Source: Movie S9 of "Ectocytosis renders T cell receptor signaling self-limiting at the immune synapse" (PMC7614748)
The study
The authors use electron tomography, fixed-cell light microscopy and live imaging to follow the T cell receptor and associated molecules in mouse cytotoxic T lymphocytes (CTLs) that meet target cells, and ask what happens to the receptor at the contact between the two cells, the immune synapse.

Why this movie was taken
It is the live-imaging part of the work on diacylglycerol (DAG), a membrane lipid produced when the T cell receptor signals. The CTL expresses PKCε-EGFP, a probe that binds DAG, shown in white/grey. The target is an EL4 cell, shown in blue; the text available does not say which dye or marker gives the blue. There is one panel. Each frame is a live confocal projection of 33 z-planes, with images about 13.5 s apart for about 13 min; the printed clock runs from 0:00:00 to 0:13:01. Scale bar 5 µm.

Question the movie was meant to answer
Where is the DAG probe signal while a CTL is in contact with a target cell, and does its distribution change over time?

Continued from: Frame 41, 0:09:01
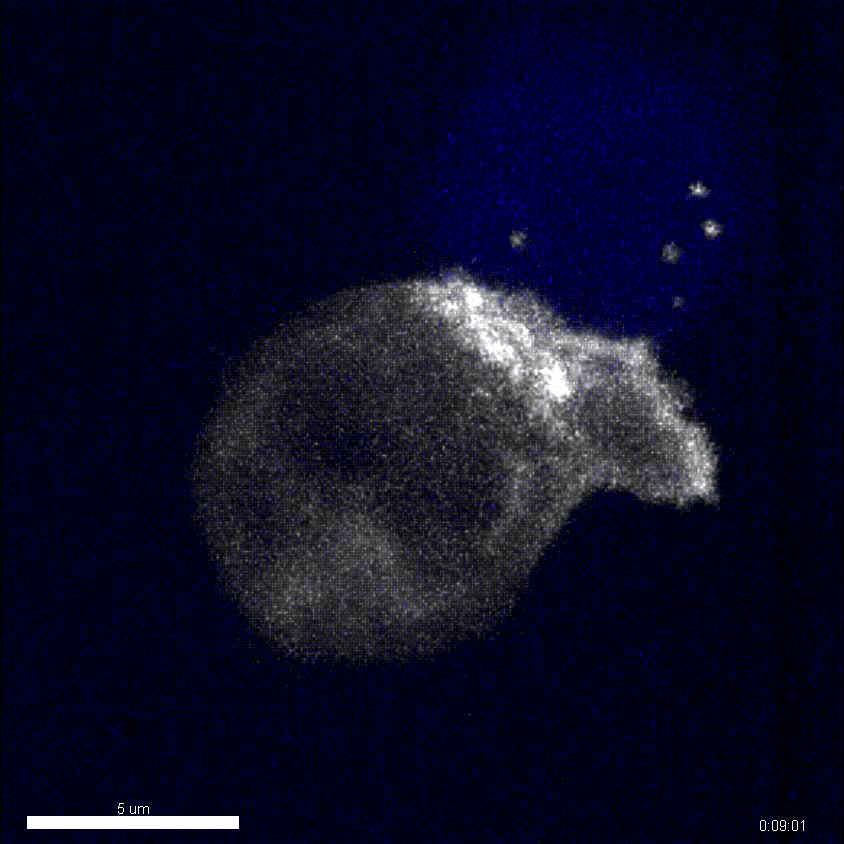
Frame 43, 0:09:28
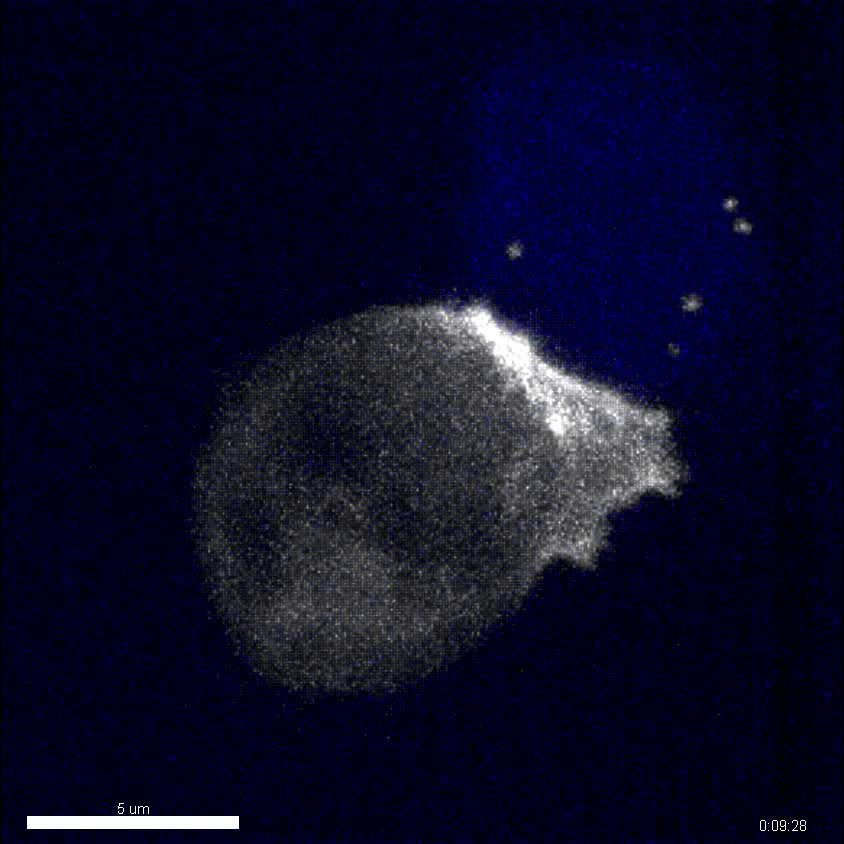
The CTL draws its side lobe back toward the body and smooths the crumpled membrane at the synapse, while its DAG-rich domain becomes more compact. The lumpy PKCε-EGFP band is already smoother by 0:09:14. By 0:09:28 it is brightest over about 2 µm at one end of the contact, where it splits into two dimmer lines: one follows the target-facing edge, the other runs inward to a bright spot. The inner line could be the remaining base of a fold, with DAG still made where receptors are engaged. Part of the earlier brightening was therefore probably stacked membrane.

The lobe's probe-rich outer edge first shrinks to its tip, then dims, so that signal was short-lived and fits ruffling better than a lasting DAG domain. A short new projection fills the notch beside it. The internal-looking arc fades without visible vesicles.

The whole CTL recedes about 0.7 µm, leaving the shed particles on the target side. They move in different directions by up to about 1.3 µm, perhaps because the target rotates or its membrane flows.

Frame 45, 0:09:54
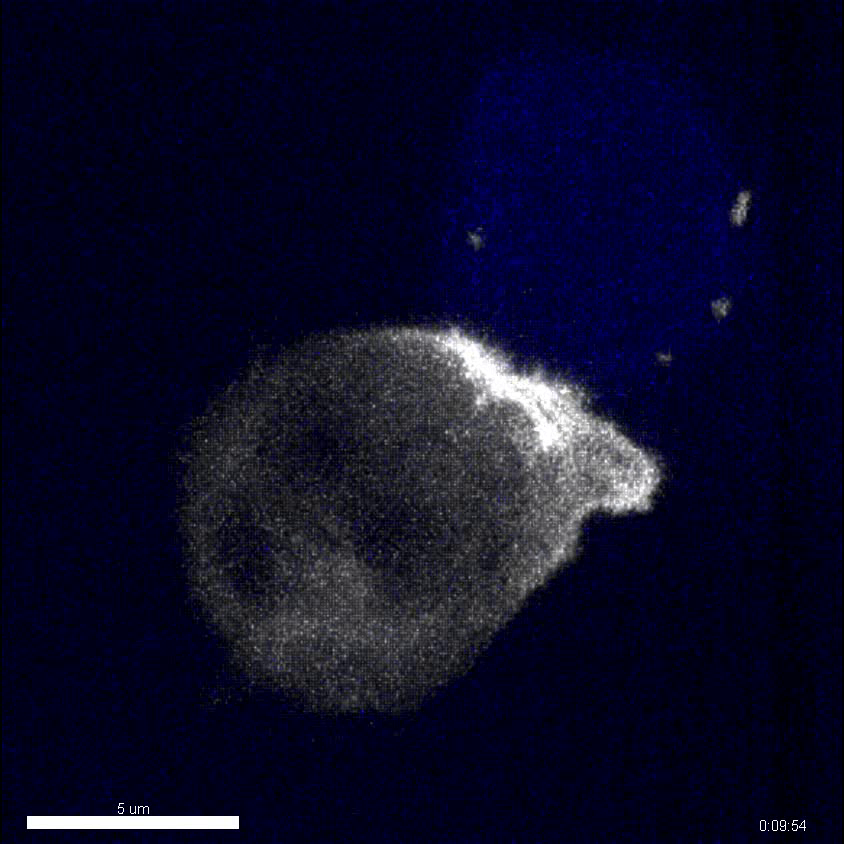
The CTL reels in its side lobe while its DAG-rich membrane extends and thickens at the synapse. The short projection beside the lobe persists to 0:09:41, then flattens into the cell flank by 0:09:54. The lobe sharpens to a brief point, then becomes a blunt process with a moderately bright rim, probably as its actin support retracts.

The inner line of PKCε-EGFP does not fade as a leftover fold might. It brightens into a continuous band over 3 µm long by 0:09:41, then broadens and ruffles on the target-facing side. My fold-base reading is therefore weaker: this may be the true contact face, with the lobe projecting above or below it. Continued DAG production would explain the signal, though overlapping membrane could add to it.

The CTL recedes about another 0.5 µm. Two shed particles meet or overlap in projection to form one elongated spot at the target's margin. Particles on opposite sides of the target move apart, which fits attachment to a rotating or deforming target surface.

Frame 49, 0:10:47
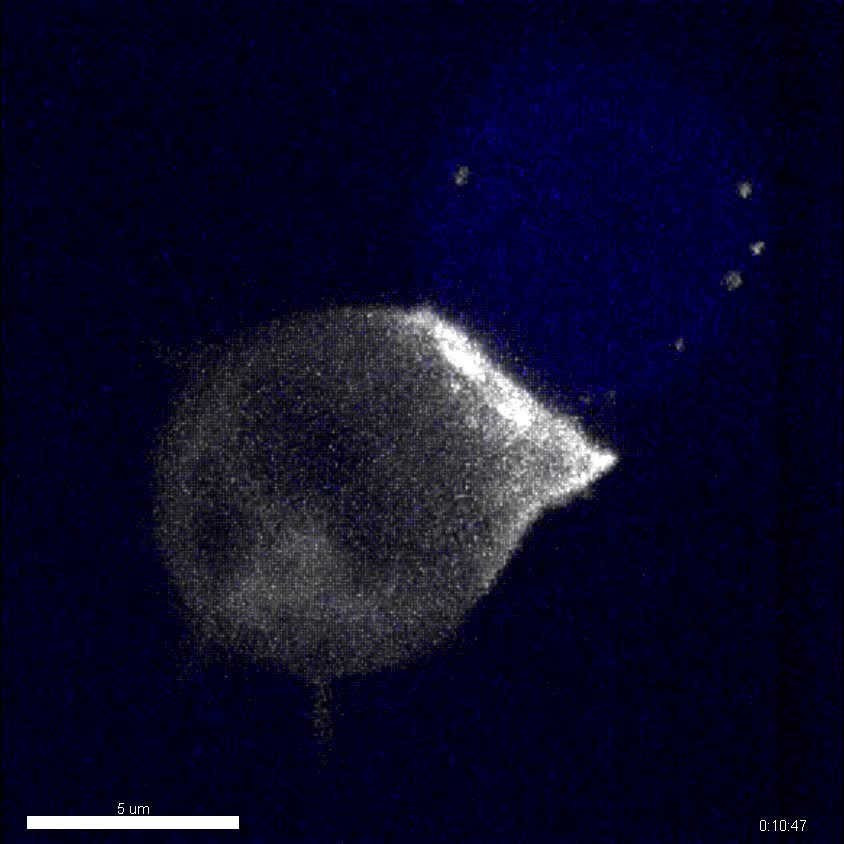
The CTL folds its side lobe back in and restores a flat synapse, with DAG still concentrated there. The lobe ruffles first: a bump rises beside the band at 0:10:07, and by 0:10:21 the lobe is broad and ragged. It then shrinks to a sharp point in line with a straight interface nearly 6 µm long, probably as its actin support retracts. PKCε-EGFP becomes a smoother streak about 3.5 µm long on this interface, supporting the view that it marks the true contact face. The thin tip outshines the cytosol, suggesting membrane-bound probe there, though folding could contribute.

The CTL shifts nearly 1 µm, mostly along the contact, so it is no longer simply backing away. A dim process grows to about 2 µm from its rear flank; its tip advances outward, favouring active protrusion over a retraction fibre.

The elongated particle separates into two spots, so the earlier merging was overlap or brief contact. Particles on both sides of the target now move away from the CTL, which rigid rotation alone explains poorly; target movement or membrane flow may contribute.

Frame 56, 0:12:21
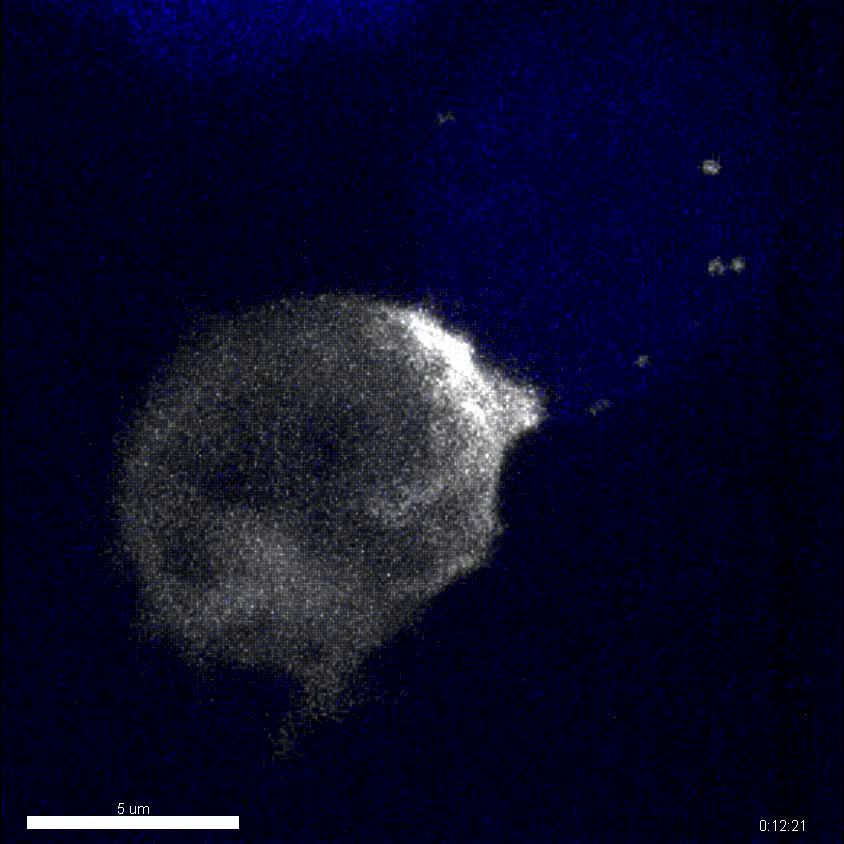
The CTL retracts the outer corner of its contact, shortening the synapse while DAG signalling persists there. The sharp tip blunts by 0:11:01, when a short thread links it to a faint shed particle. The corner then draws back about 2 µm, roughly half of it with the receding cell body, leaving that particle about 1.2 µm clear. This again fits membrane held on the target while the cell withdraws. The interface shortens from nearly 6 to about 4.5 µm, but the PKCε-EGFP band stays over 3 µm long, thickening before it narrows.

A probe-positive patch inside the lateral flank appears by 0:11:14 and goes by 0:11:55. A small spike and then a blunt bulge follow nearby, with a faint arc inside; ruffling is likelier than vesicles arriving from the synapse.

The rear process broadens at its base, probably as cytoplasm enters it, supporting active protrusion during retreat. Particles at the target's far margin now shift with the CTL, so their earlier outward movement was not sustained. A brighter labelled cell, probably another EL4, enters without touching the CTL.

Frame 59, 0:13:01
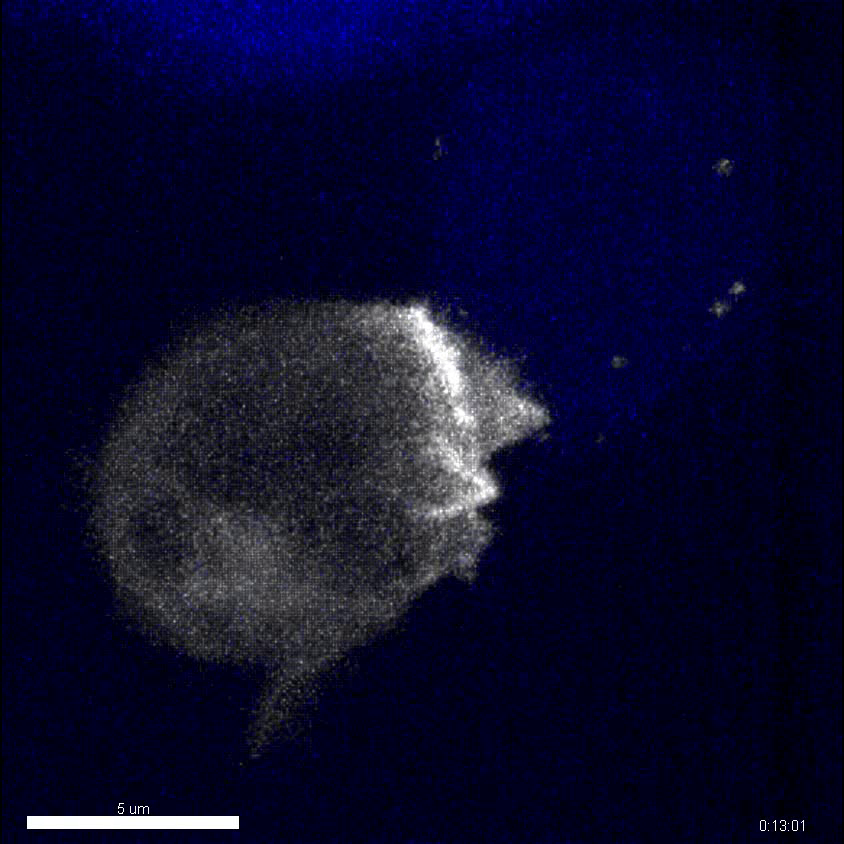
The CTL ends the movie still signalling at its synapse, while ruffling on its side. The faint arc inside the flank brightens into a hook by 0:12:35, then moves more than 1 µm outward and becomes a probe-rich wedge at the cell edge by 0:13:01. Movement toward the edge, against the cell's slight retreat of up to 0.5 µm, favours a ruffle on the upper or lower surface over a vesicle leaving the synapse. Folding or local DAG could explain its brightness.

The PKCε-EGFP band narrows and dims slightly but stays about 3 µm long. A dim sheet extends up to 2 µm beyond it, its tip nearly fixed as the body recedes, so adhesion probably still holds there. The bound probe therefore does not fill the whole target-facing protrusion. A shed particle approaches that corner, while others move in different directions, consistent with target-surface flow or deformation.

Over 13 minutes, DAG at the contact falls steeply in the first six minutes and recovers after the CTL spreads on the target again. Some probe-bearing membrane stays outside the CTL, beside or on the target; visible internalisation remains unsupported.

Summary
T cell receptor signalling produces DAG in the CTL membrane, which recruits PKCε-EGFP from the cytosol; DAG kinases and membrane movement limit the patch. The movie opens with a bright probe band over 6 µm long facing the EL4 target. Within two minutes the target rounds up, pulling back a long process from the CTL's flank, and the contact shortens. From about 2:00 the CTL also pulls back on one side, leaving probe-bearing particles; a beaded strand at 3:25 breaks up by 4:05. The DAG signal falls throughout this retreat and is lowest at about 5:52. By 6:32–6:45 the CTL spreads a sheet over the target, and a probe-rich arc appears on its flank. The sheet enlarges, then collapses by 9:01 as bound probe returns to the synapse. The band is strong at 9:54–10:47 and still about 3 µm long at 13:01. The CTL therefore passes through one cycle of DAG loss and recovery while contact persists. No lytic granules or target death were assayed, so the movie cannot show whether it killed.

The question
The DAG probe is concentrated at the target-facing membrane throughout, above a dim cytosolic pool, but its amount changes greatly. Bound signal is roughly 30% of the cell's total at 0:00 (an underestimate, because the display is clipped), 15% at 2:58, 6% at 4:18 and 3% at 5:52, then about 25% by 9:01 and 20–30% to the end. Early on, cytosolic signal rises while whole-cell signal drops only about 10%, so probe leaves the membrane rather than bleaching. This fits earlier work in which a CTL lost synaptic DAG within about 4.5 min of meeting an EL4 cell (PMC6162341). Some probe stays outside the cell in particles (from 2:15), and some appears on the flank (6:45, 13:01). Location and change are clear, the cause only partly: without a membrane marker, folding can mimic DAG gain, especially at 8:33–9:28. Initial recruitment was not filmed, and this is one cell.

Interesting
1. Retraction leaves probe-bearing particles that end up at or on the target (2:15–5:52, 11:01). The authors describe them as ectosomes formed from the labelled synapse and transferred to the target. Most are followed for minutes around the target's margin, which fits attachment to its surface; uptake is not shown. The fall in DAG signal coincides with most of this shedding, but the particles look too dim to carry it all away. I am sure of shedding, less sure whether by budding or tether breakage. Test: image labelled receptor, a membrane dye and a DAG-binding-deficient probe, with correlative electron tomography.

2. Probe-rich arcs form on the flank, apparently without target contact (6:45, 13:01). They could be DAG-rich ruffles or folded membrane. I am moderately sure they are ruffles, because the late arc moved to the cell edge, and in another movie of this study the same probe marks ruffling membrane after caged SAG, probably a DAG, is released in a CTL with no target in view. Test: inspect the single z-planes, ratio the probe to a membrane marker, and inhibit Arp2/3 or PLCγ1.

3. DAG recovers only after the CTL spreads on the target again (6:32–9:01). New receptor engagement may restart signalling. I have moderate confidence, because folding adds brightness. Test: image a calcium reporter or PLCγ1 with the DAG probe, and block renewed spreading.

